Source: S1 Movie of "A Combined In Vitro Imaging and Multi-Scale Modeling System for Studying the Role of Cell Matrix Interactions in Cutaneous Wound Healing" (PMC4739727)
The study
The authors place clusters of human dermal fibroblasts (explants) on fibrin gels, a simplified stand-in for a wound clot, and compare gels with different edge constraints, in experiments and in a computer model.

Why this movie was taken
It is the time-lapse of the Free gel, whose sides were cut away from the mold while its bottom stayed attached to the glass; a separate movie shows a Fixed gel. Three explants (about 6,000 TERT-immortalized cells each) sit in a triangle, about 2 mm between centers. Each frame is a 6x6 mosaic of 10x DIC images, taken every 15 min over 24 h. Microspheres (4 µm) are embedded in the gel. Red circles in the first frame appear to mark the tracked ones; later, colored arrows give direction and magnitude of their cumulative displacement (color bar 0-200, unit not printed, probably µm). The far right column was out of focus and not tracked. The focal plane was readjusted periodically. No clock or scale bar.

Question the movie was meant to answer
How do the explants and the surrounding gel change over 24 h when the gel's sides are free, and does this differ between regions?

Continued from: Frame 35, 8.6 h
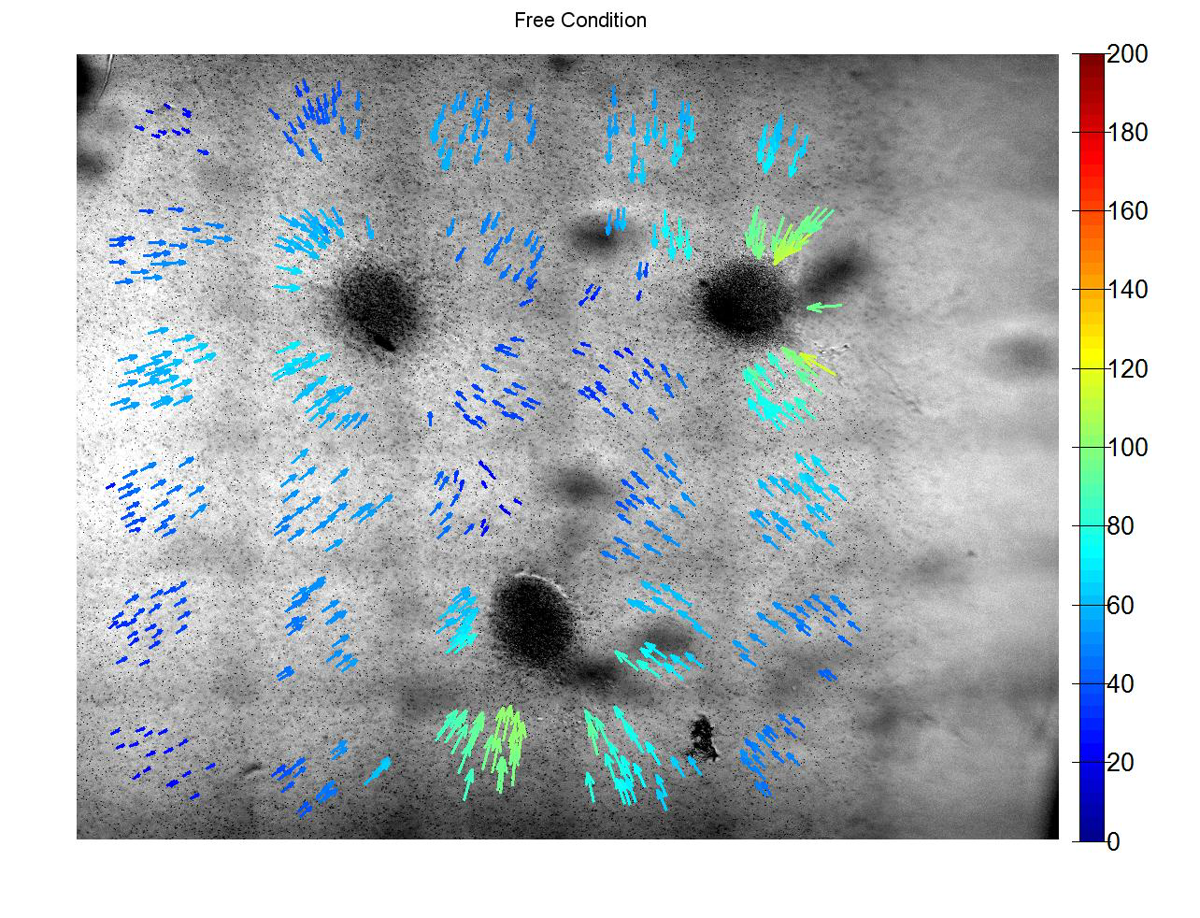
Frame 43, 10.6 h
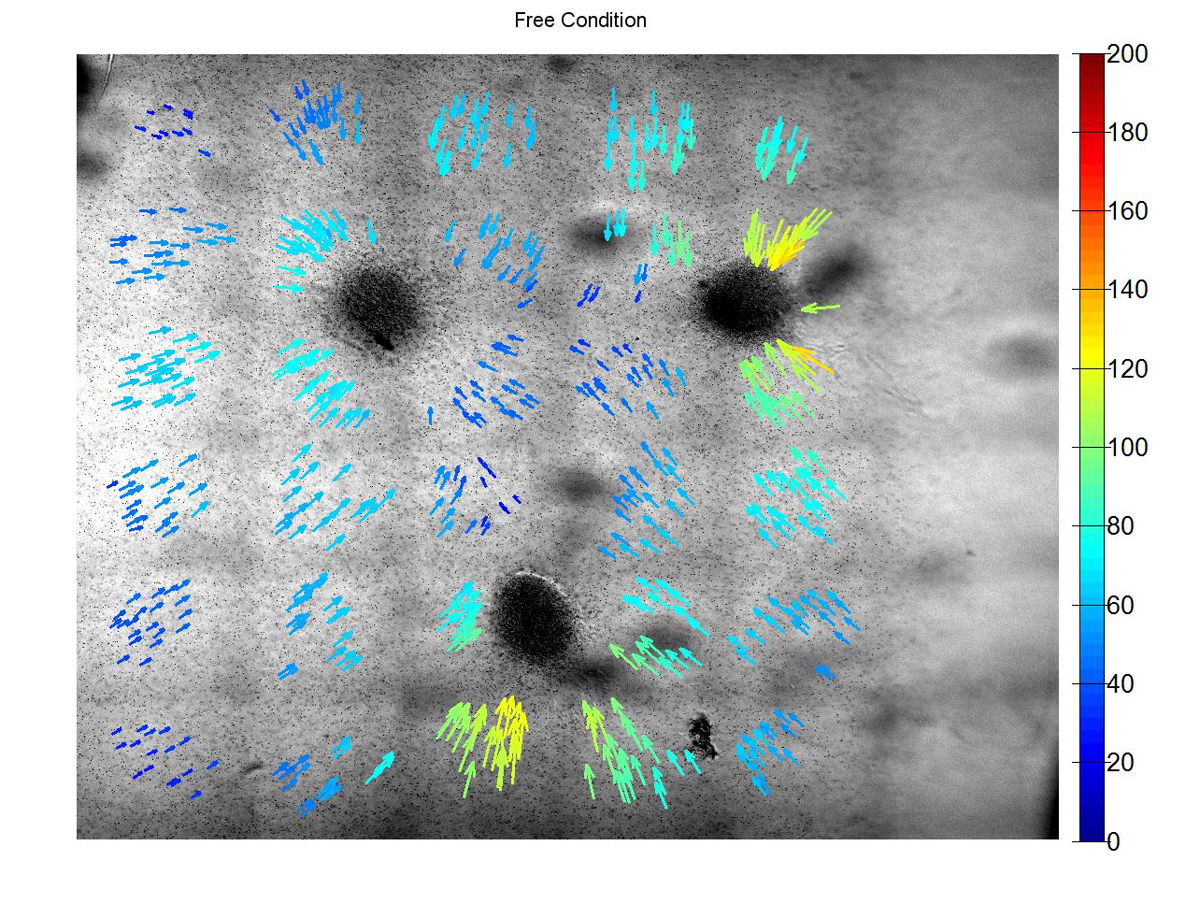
The fibroblasts are still hauling fibrin inward without a pause, but the three explants are increasingly unequal. Over two hours, beads beside the upper-right explant's outer flank rise to about 105-131 on the scale and those below the lowest one to about 100-121, gaining roughly 7 and 10 units per hour. Those beside the upper-left explant reach only about 65-78, gaining less than half as fast. Contraction is probably sustained by actomyosin, with local adhesion, gel restraint and continued shortening of the lowest explant setting each yield.

The slowest fibrin, midway between the explants just above the lowest one, stays at about 18-20 while fibrin on both sides keeps approaching it. This supports opposing pulls balancing there, with the fibrin squeezed between them. Fibrin nearer the upper pair has moved about 40-55, mostly toward the upper-left explant.

The radial streaks on the upper-right explant's outer, lower side are more distinct. They could be aligned fibrin or gel wrinkles, and one still traces the row of particles present from the start. No spindle-shaped cells are resolvable, so traction is still clearer than migration.

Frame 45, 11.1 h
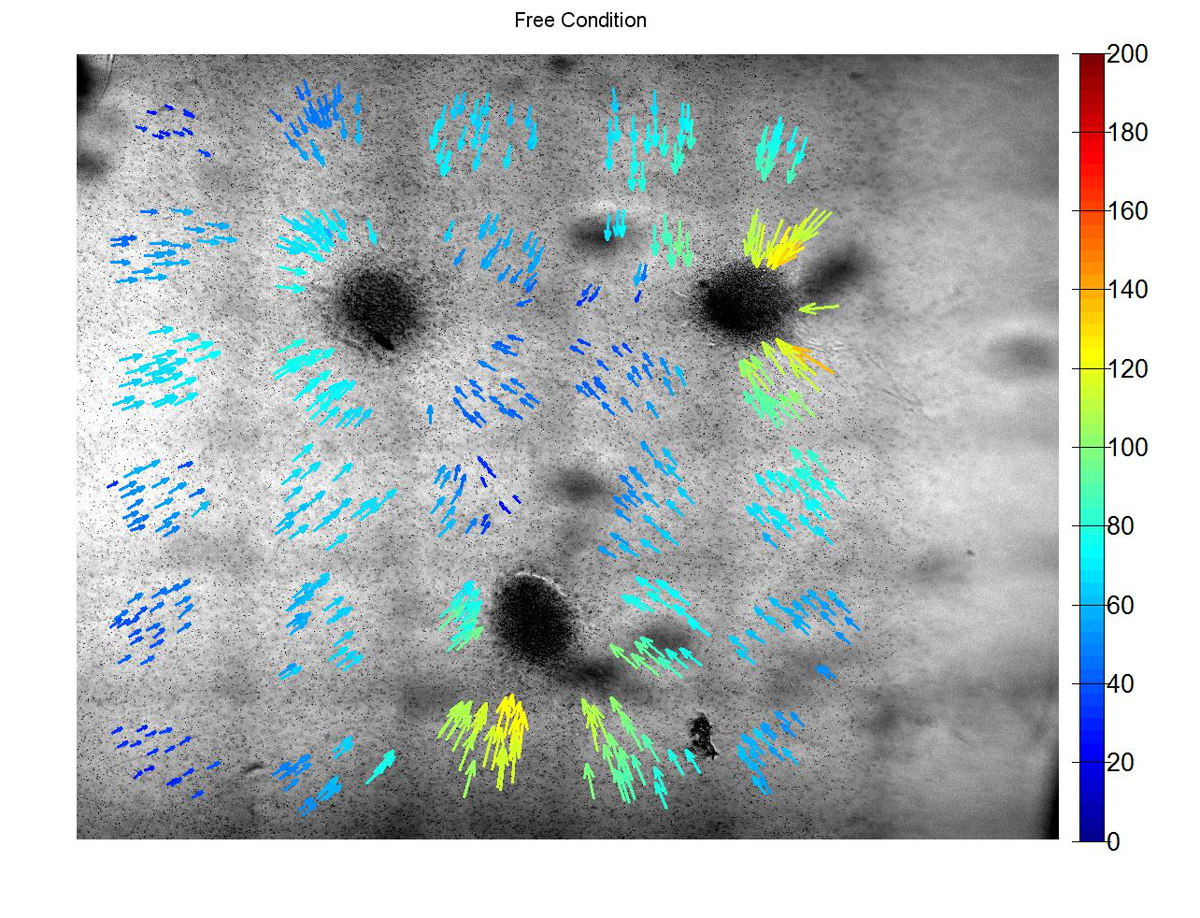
The fibroblasts keep drawing fibrin inward with no new phase. Over half an hour, the strongest displacements rise only a few units, to about 120-140 on the scale beside the upper-right explant and about 125 below the lowest one. Beads near the upper-left explant edge up to about 70-75. Directions hold and fibrin inside the triangle barely moves, so tension is probably sustained against balanced pulls there.

Close up, the upper-left explant's rim carries short radial streaks on its outer side and, lower down, streaks running along its edge. The radial ones could be protrusions, emerging cells or stretched fibrin; the edge-parallel ones better fit fibrin folding as it is pressed against the rim. The streaks beyond the upper-right explant also persist and run roughly radially, as expected of aligned fibrin under tension, though individual fibers and cells remain unresolved.

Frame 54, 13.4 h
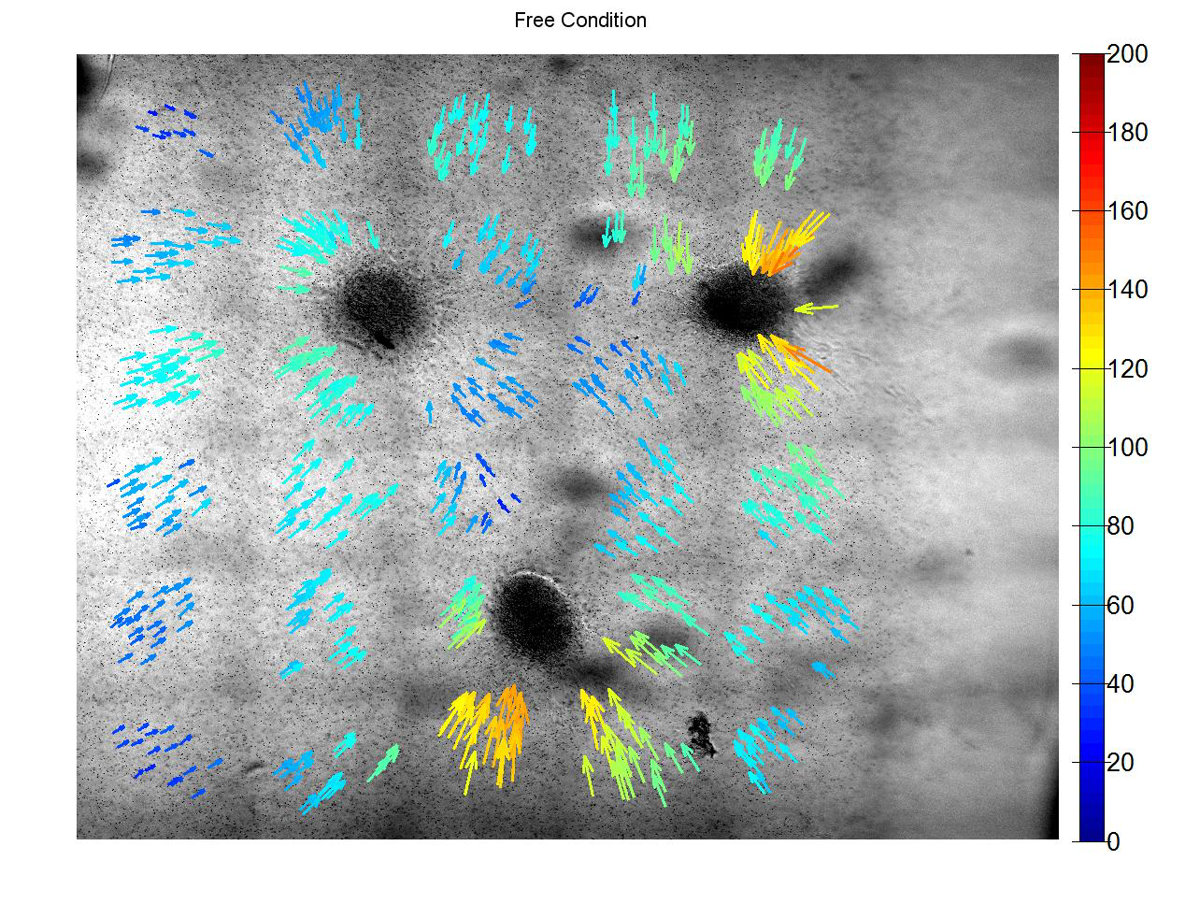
The fibroblasts keep reeling in fibrin from all sides, perhaps slightly more slowly. Over 2.3 h, beads beside the upper-right explant's outer flank rise to about 130-150 on the scale and those below the lowest one to about 120-141, gaining roughly 6-7 units per hour. Beads beside the upper-left explant reach about 75-88.

Distant fibrin above the upper-right explant now reads about 85-98, having gained nearly as much as fibrin near the rim. The recent motion there is therefore mostly towing rather than further stretching. Stretched fibrin may have stiffened, as it does under fibroblasts in other work (PMC2711623), or its hold on the glass may be loosening.

Inside the triangle, only fibrin just above the lowest explant stays near 30, while fibrin closer to the upper pair has moved about 45-65, mostly up toward the upper-left explant. Opposing pulls thus cancel only locally. The streaks beyond the upper-right explant's lower outer flank have become more numerous and more strictly radial, as expected if fibrin there is aligning under tension, though wrinkling would look similar. Spindle-shaped cells remain unresolved.

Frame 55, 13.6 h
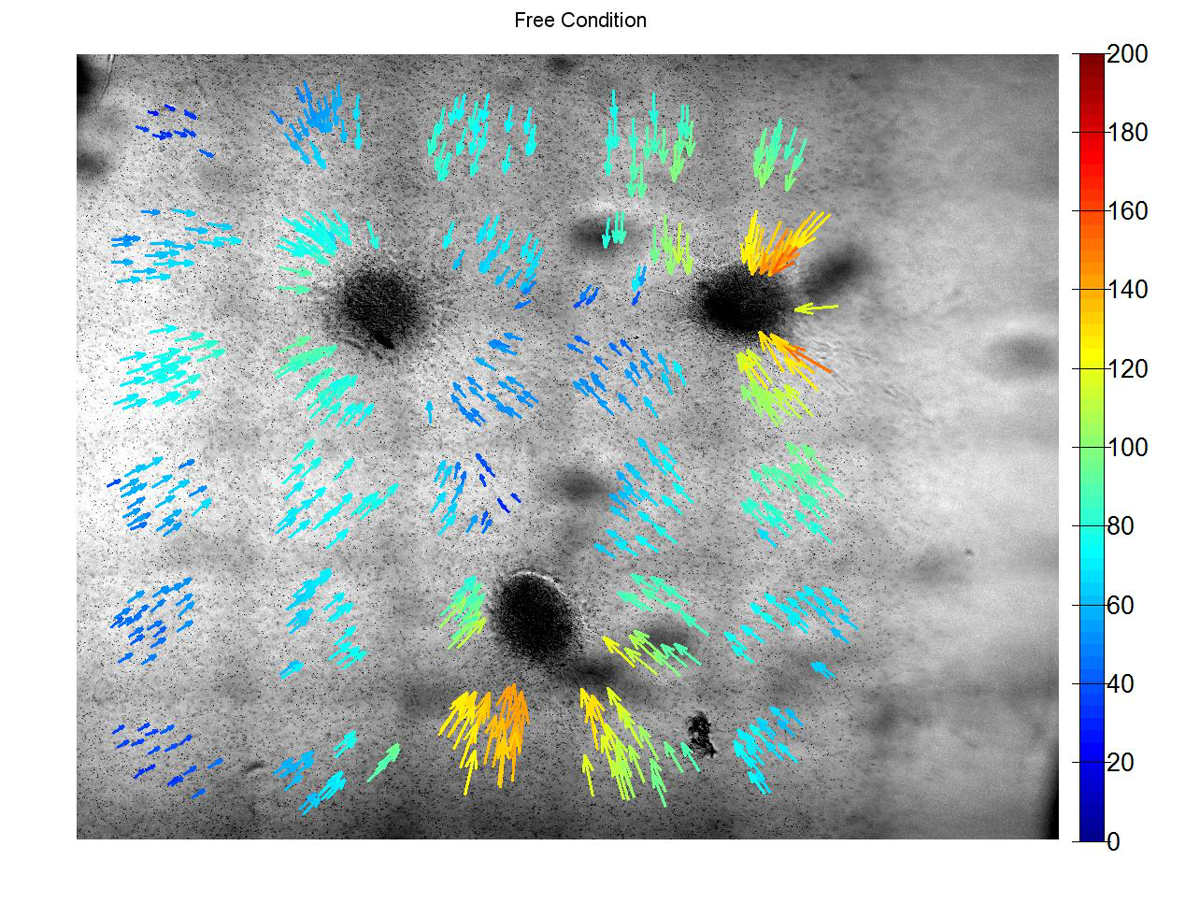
The fibroblasts keep holding and slowly adding to their pull. Over this 15 minutes the largest displacements rise only a unit or two, to about 150 on the scale beside the upper-right explant's outer flank and 140-145 below the lowest one. Directions and the explants' outlines do not change. No bead group visibly recoils, so the tension is still being held, but this interval is too short to say whether the slight slowing continues.

The grip around the upper-right explant looks uneven. The single tracked bead facing straight outward has moved only about 115-120, less than the 140-150 of some beads diagonally above and below it. Cells may pull harder on those flanks, or already compacted fibrin may limit movement at the outward rim, but one bead cannot decide. The radial streaks beside the lower flank persist where displacement is high, consistent with aligned or wrinkled fibrin. No spindle-shaped cells are resolvable.

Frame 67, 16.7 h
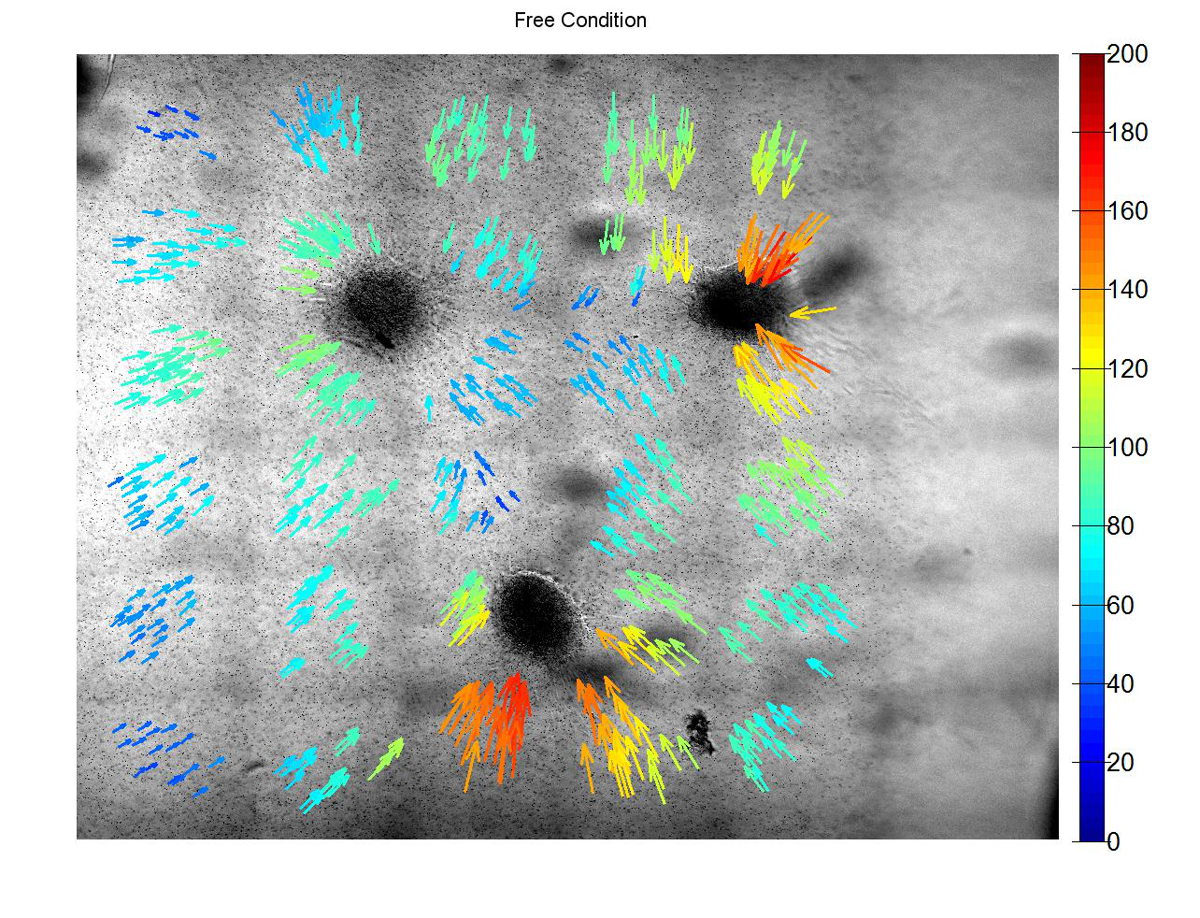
The fibroblasts are still pulling fibrin in, and the slight slowing at 13.4 h has not deepened much. Over 3.1 h, beads on the upper-right explant's outer flank rise to about 130-175 on the scale and those below the lowest one to about 144-166, gaining roughly 5-6 and 7 units per hour. Those beside the upper-left explant reach only about 85-100. With no recoil, actomyosin tension is probably sustained while fibrin yields or slides.

The explants' outlines change little over this interval, but their rims are turning fibrous. The upper-left explant's fringe now resolves into distinct short radial strands on its outer and triangle-facing sides, and the first fine strands leave the upper-right explant's triangle-facing rim. These could be protrusions, emerging cells or tensed fibrin; no single cell is resolved.

Distant fibrin above the upper-right explant, now about 100-118, again gains as much as fibrin near the rim, supporting towing over further stretching. The upper-left corner, still below about 50, lags, consistent with weaker combined pull and the glass hold. Fibrin entering the triangle from its right side gains about 10 units, but the slowest beads above the lowest explant still read about 35, so fibrin between them is probably being squeezed further.

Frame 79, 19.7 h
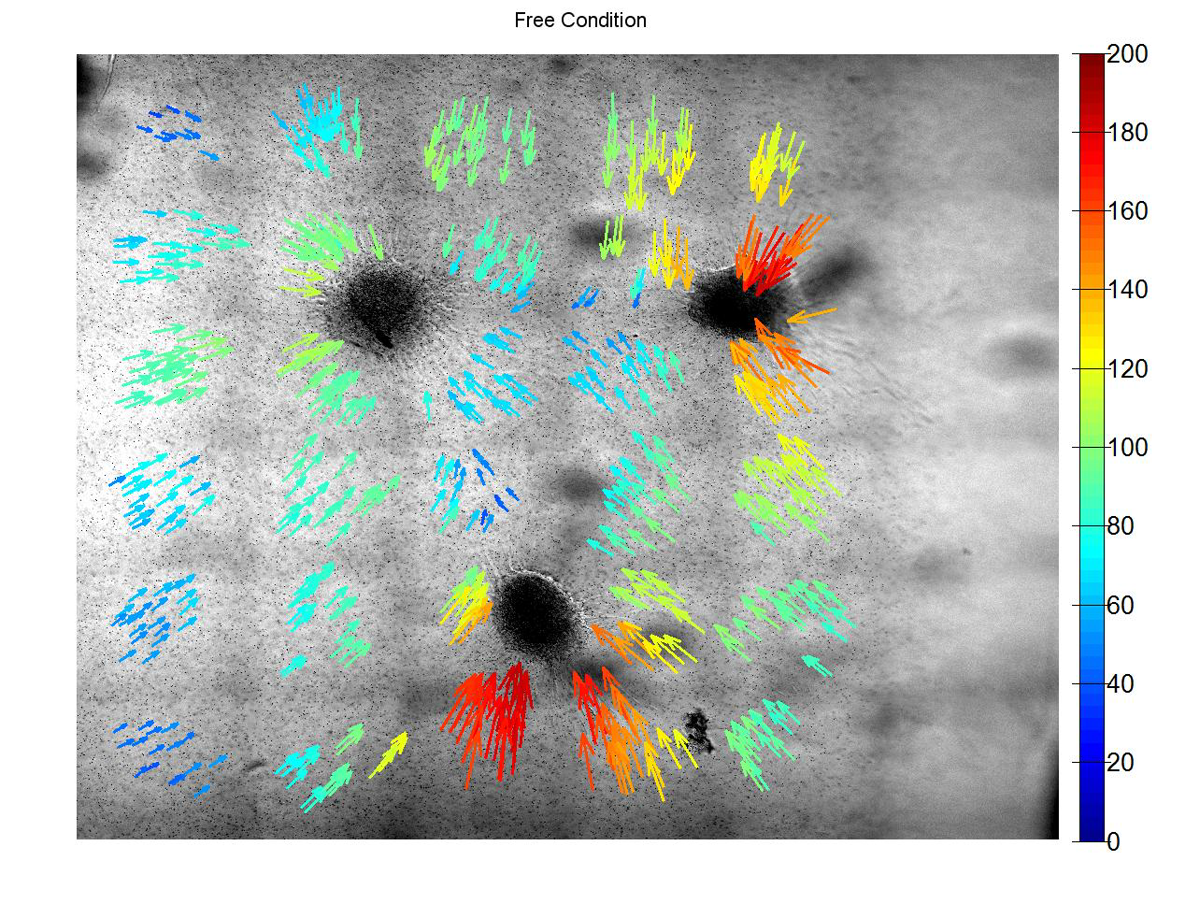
The fibroblasts keep pulling fibrin in, and the lowest explant is now clearly ahead. Over 3 h, beads below it gain about 20 units, to roughly 163-187 on the scale, a nearly unchanged rate. Those above the upper-right explant's outer flank gain only about 12, to 131-185. Resistance from stiffened or compacted fibrin could limit that explant; the lack of recoil shows that tension is still held, but it does not exclude weaker traction. Beads beside the upper-left explant reach about 90-112.

The explant rims are also becoming more fibrous. The upper-left explant's radial fringe looks longer and denser on both its outer and triangle-facing sides. The lowest explant, smooth-rimmed until recently, now sends fine strands from its upper-left rim into the triangle and shorter ones from its outer, lower rim. Their gradual lengthening makes emerging cells or protrusions following aligned fibrin more plausible than gathered beads alone, but stretched fibrin could look similar and single cells remain unresolved.

The slowest fibrin in the triangle still reads only about 40, so opposing pulls continue to cancel locally.

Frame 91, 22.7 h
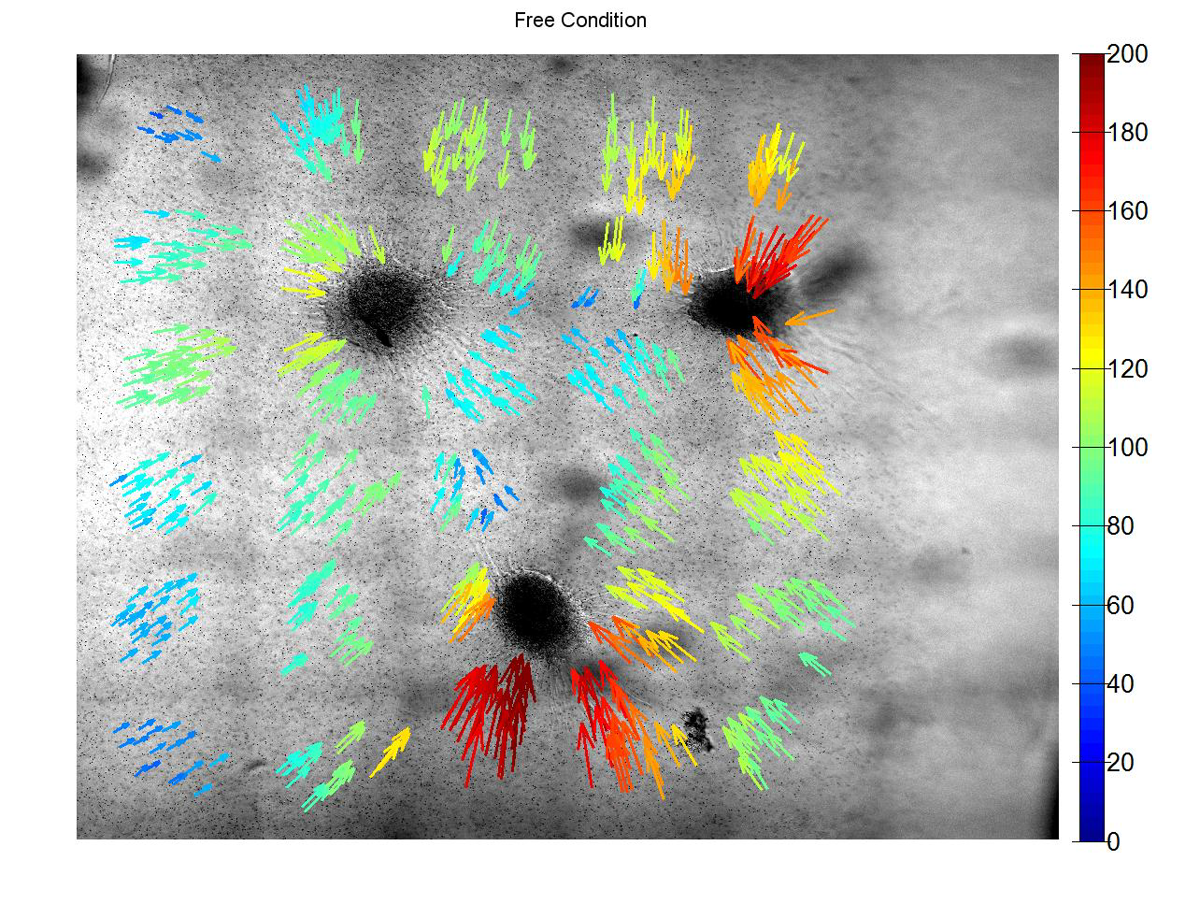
The fibroblasts are still pulling, but fibrin is yielding more slowly. Over 3 h, beads below the lowest explant gain roughly 11 units, to about 175-197 on the scale, nearly its limit. Those above the upper-right explant's outer flank gain about 5, to 141-187, and those beside the upper-left one reach about 91-121. The typical pace has fallen to about 4 units per hour at the lowest explant and 2 at the upper-right one. With no recoil, stiffening of the compacted fibrin probably explains the slowing, although weakening traction is possible.

Fine strands persist on the triangle-facing rims of all three explants. Those of the upper-left and lowest ones point toward each other but do not bridge the gap, and the lowest explant's outer, lower rim carries strands as well. They probably are cells or protrusions following aligned fibrin, though single cells remain unresolved.

Fibrin between the upper-left and lowest explants converges crosswise from both sides. Beads nearer the upper-left explant also move toward it more than those beside the lowest explant's upper rim, so this fibrin is being stretched lengthwise while it is squeezed. Small net displacement there therefore does not mean low tension.

